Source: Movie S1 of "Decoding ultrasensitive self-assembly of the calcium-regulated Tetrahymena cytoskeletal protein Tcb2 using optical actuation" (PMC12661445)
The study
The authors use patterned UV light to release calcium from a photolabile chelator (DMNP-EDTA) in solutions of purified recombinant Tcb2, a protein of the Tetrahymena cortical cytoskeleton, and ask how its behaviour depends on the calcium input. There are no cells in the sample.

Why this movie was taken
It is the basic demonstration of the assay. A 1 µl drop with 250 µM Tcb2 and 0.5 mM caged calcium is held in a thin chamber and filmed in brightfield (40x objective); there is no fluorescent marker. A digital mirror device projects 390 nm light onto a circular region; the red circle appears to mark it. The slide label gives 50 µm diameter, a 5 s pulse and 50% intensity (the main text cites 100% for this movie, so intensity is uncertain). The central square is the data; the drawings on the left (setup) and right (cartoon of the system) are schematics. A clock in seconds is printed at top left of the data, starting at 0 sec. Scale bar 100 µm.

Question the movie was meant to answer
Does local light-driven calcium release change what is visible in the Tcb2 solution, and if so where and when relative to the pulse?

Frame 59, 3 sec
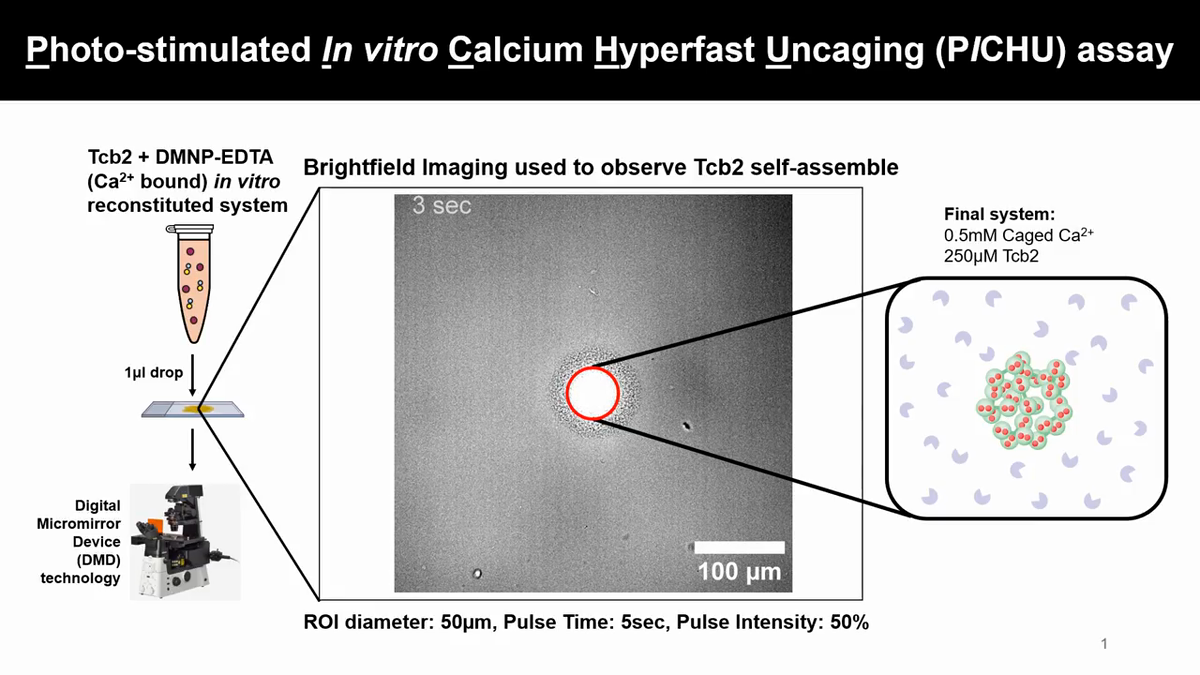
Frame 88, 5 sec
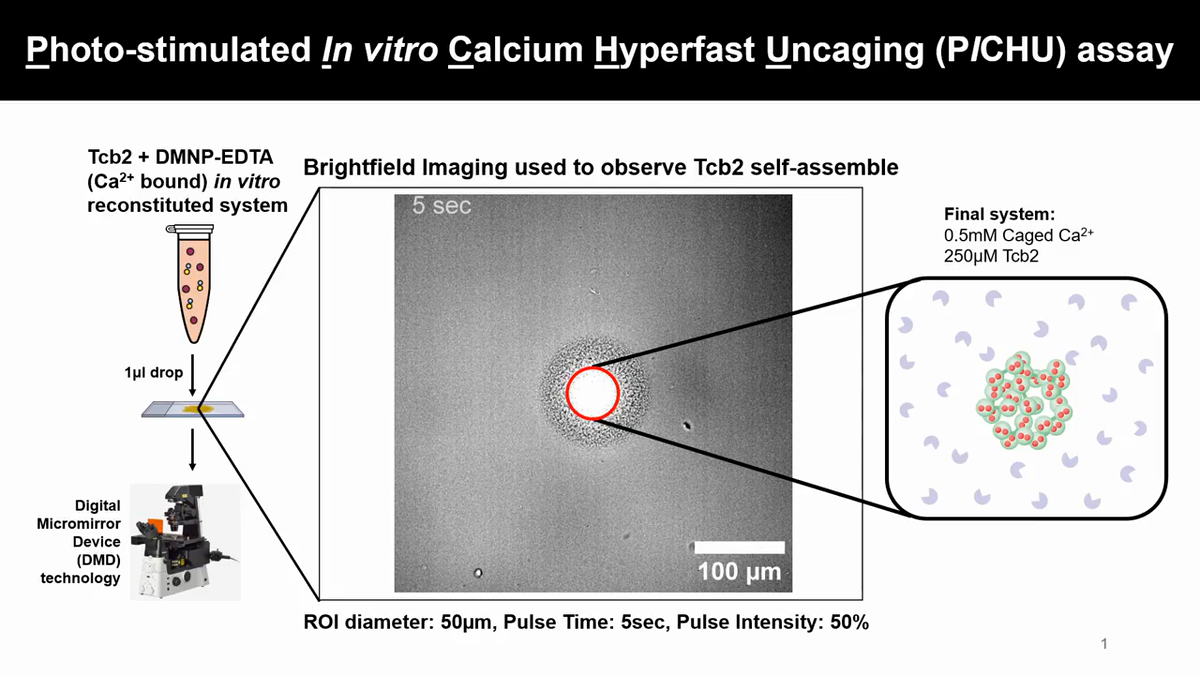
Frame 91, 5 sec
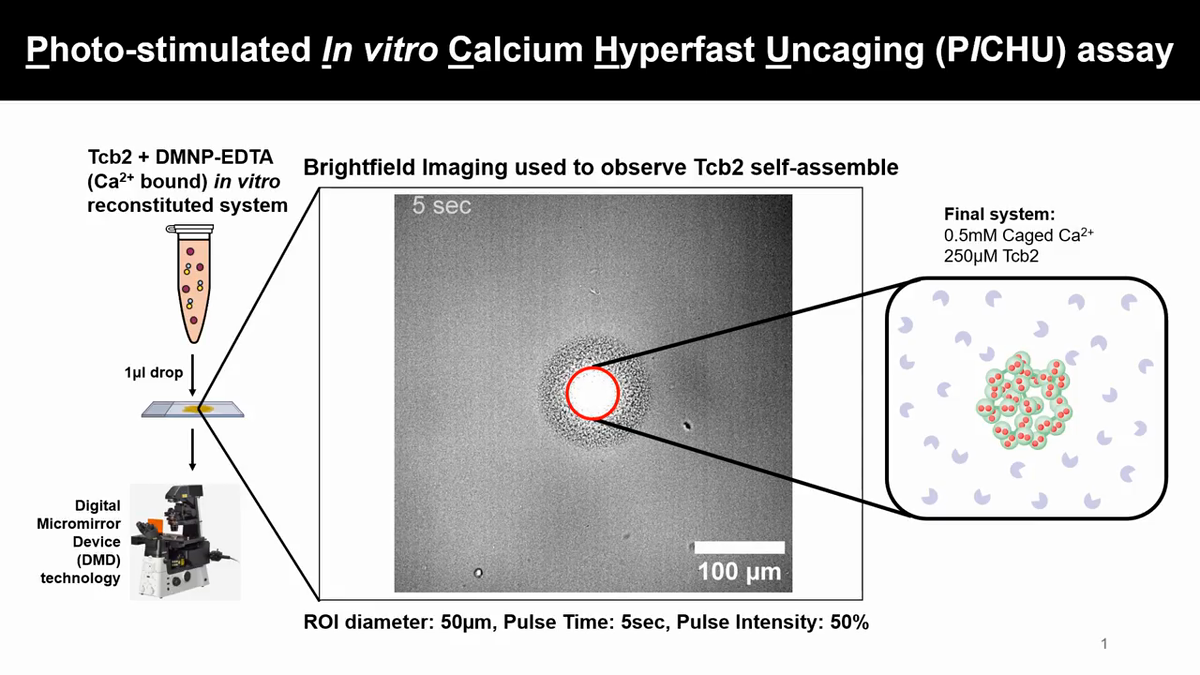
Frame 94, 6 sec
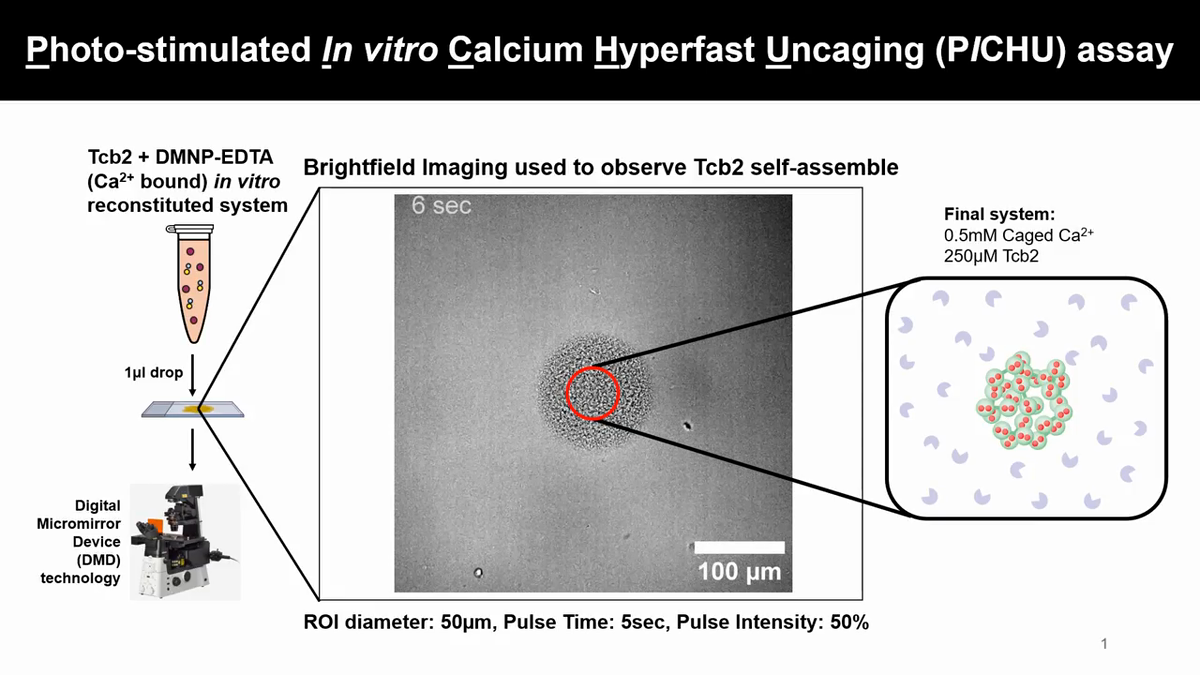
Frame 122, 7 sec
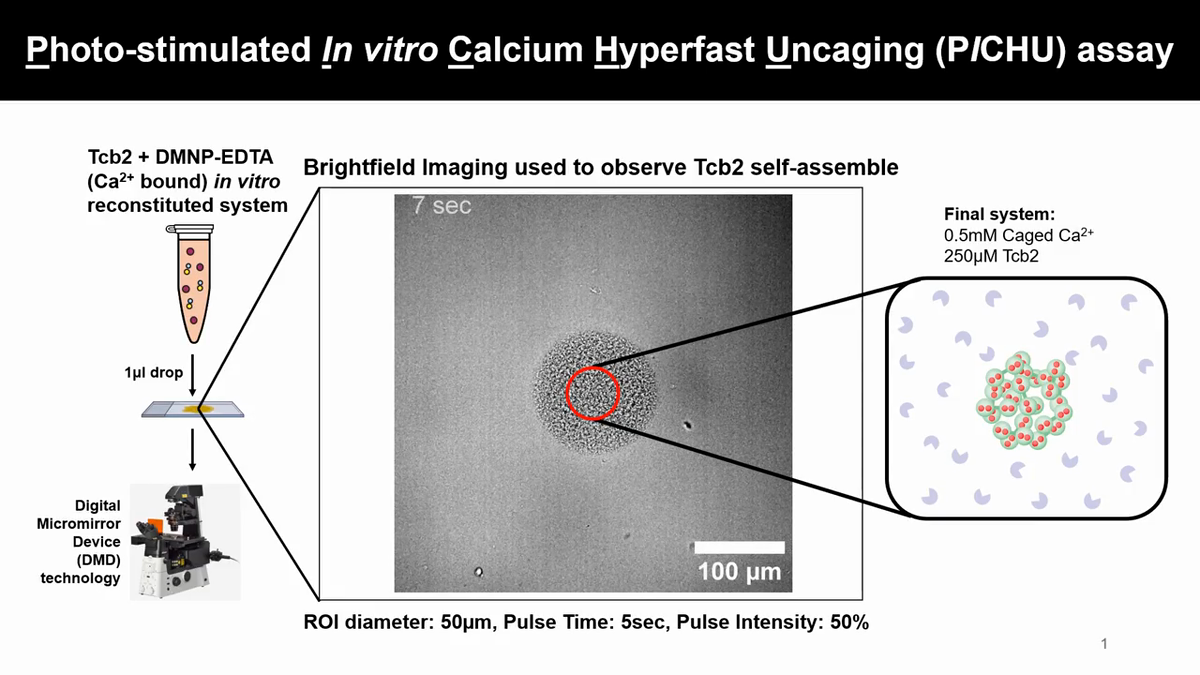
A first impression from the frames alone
Tcb2 assembly spreads well past the light as a nearly circular front, continues briefly in the dark, then arrests. Frames: grain appears at the rim at about clock 2 sec and reaches about 20 µm past it near 3 sec, 33 µm at 5 sec and about 40 µm near 7 sec. The last roughly 5 µm is gained after the light goes off, and the edge is static from about 8 sec. The final zone covers about 5.7 times the circle's area. Existing grains stay in place while the edge passes, so new assembly carries the front. Knowledge: calcium diffuses and is captured by EF-hand proteins and intact chelator; nitrobenzyl-cage photolysis also makes protons and by-products that diffuse. Inference: the front is a moving calcium-loading threshold that stops when mobile calcium is used up or recaptured. Stray 390 nm light, delayed nucleation in solution already loaded, or a pH or by-product front remain alternatives. Growth in the dark rules out a need for continuous light but not all of these.

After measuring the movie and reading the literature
Protein network keeps spreading after light ends
A calcium-triggered protein network spreads well beyond the spot where light frees the calcium, and in 7 of the 8 recordings where a network forms its edge keeps advancing for seconds after the light goes off, although the paper says growth stops then.

Tcb2 is a Tetrahymena cortical protein that assembles when loaded with calcium. Here a spot of near-UV light frees caged calcium and a grainy network appears. The first reader saw it spread past the spot, continue briefly in the dark and stop.

The spread and the dark phase are real. In Movie S1 the edge moves from about 44 µm part-way through the pulse to 61-65 µm at light-off, then gains 4-5.5 µm in about two seconds. Using only frames after the light step, 8 of 8 sectors gain 2.8-5.0 µm. The average edge then holds; drift hides any small recession. Existing grain does not move outward, so the edge advances by new assembly.

Across the paper's movies, 7 of 8 recordings that form a network show dark advance: S1, both S2 spots, and wild type and EF1, EF2 and EF3 mutants in S4. The exception is S3, filmed with Rhod-5N, where the edge stays at 32-33 µm. The EF4 mutant forms no network under the same nominal light.

The cause is not directly tested. No movie images calcium at the moving edge in S1, and no calcium-free cage, chelator series or 390 nm profile is available. The best account is outward movement of released calcium, a loading threshold and recapture. It fits square-root-like growth in 5 of 5 recordings fitted, falling behind after light-off, and indicator spread without Tcb2. A fixed stray-light dose fits poorly: halo times lit time at the front falls four- to sixfold with distance, though the camera halo may not be the UV profile. Against a purely transport-led dark phase, indicator signal falls within 1-2 s and does not widen, while EF1 and EF2 networks advance for about ten seconds. Slow assembly of already loaded protein may therefore cause much of it.

Most of the finding is in the source paper: spread, diffusion, radius curves and threshold. The nearest other paper opened, PMC13035854, reports square-root growth and a calcium-led boundary, with outward relaxation after light-off. What is left is the dark advance. The text and legend say growth stops with the pulse, and the plotted 100% curve rises only about 1 µm later. Supplementary Figures S3 and S4 do not address it. It is a modest correction, physically unsurprising, but relevant to a threshold read at the network edge. Differences between constructs rest on one recording each and are only a lead.

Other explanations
1) Stray 390 nm light alone: about 5%. Test run: if a fixed stray dose set the edge, camera halo times lit time should be equal wherever the front arrives. It falls from 75 to 20 (WT, 72 to 118 µm) and from 80 to 13 (EF2, 72 to 129 µm). Limits: halo is from the EF4mut panel and passes a 405 LP filter, so it may not be the 390 nm profile; a contribution near the rim remains possible.
2) Delayed nucleation or slow growth in solution already loaded: about 40% as main cause of the dark phase, 15% for the whole spread. For: contrast at each radius rises over 1.5-8 s, and low-intensity pulses have second-scale delays. Ordered arrival does not exclude it. No test here separates it from transport.
3) Protons or photoproducts alone: about 3%. EF4mut gives no grain although the paper reports calcium loading. One recording; no calcium-free cage.
4) Outward elastic relaxation, reported for a related Tcb2 system: under 5%; grain does not move radially (one WT outlier of 1.77 px at the edge).
5) Halo removal or contrast growth mimicking motion: under 5%; the gain remains using only post-off frames, in 8 of 8 S1 sectors.

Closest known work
PMC12661445 (source, opened): same assay, spread, diffusion account, threshold and arrest; says growth stops at pulse end.
PMC13035854 (opened in part), nearest other paper: light-released calcium and Tcb2; radius approximately follows square root of time; boundary follows the calcium leading edge in a reaction-diffusion model; after light-off, resequestration, outward elastic relaxation and slow dissolution. Same front mechanism. Passages read do not report new assembly at the edge in the dark; its supplement and videos were not seen.
PMC12154716 (preprint): not available.
Four searches showed no other Tcb2 front paper by title and abstract.
Left as new: only the dark advance by new assembly, 7 of 8 recordings, against the source's statement.

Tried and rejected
Clock read from a crop that missed it, redone in a check. Fixed-threshold edge alone: replaced by adding a normalised edge and a post-off-only sector test. EF4mut's apparent 65 µm edge is halo-edge texture, constant from the first lit frames and gone after off, so edges near the rim in early lit frames were not used. S2 200 µm is unmeasurable around light-off; only gain after +1 s is used. Sector checks failed (NaN) for 6 of 8 WT, 5 of 8 EF3, 1 of 8 EF1 and 1 of 8 S2-small octants. Network stretching tested and rejected. My earlier dark gains for S4 (16-28 µm) started before light-off; they are now counted from after it. No reaction-diffusion simulation was run.

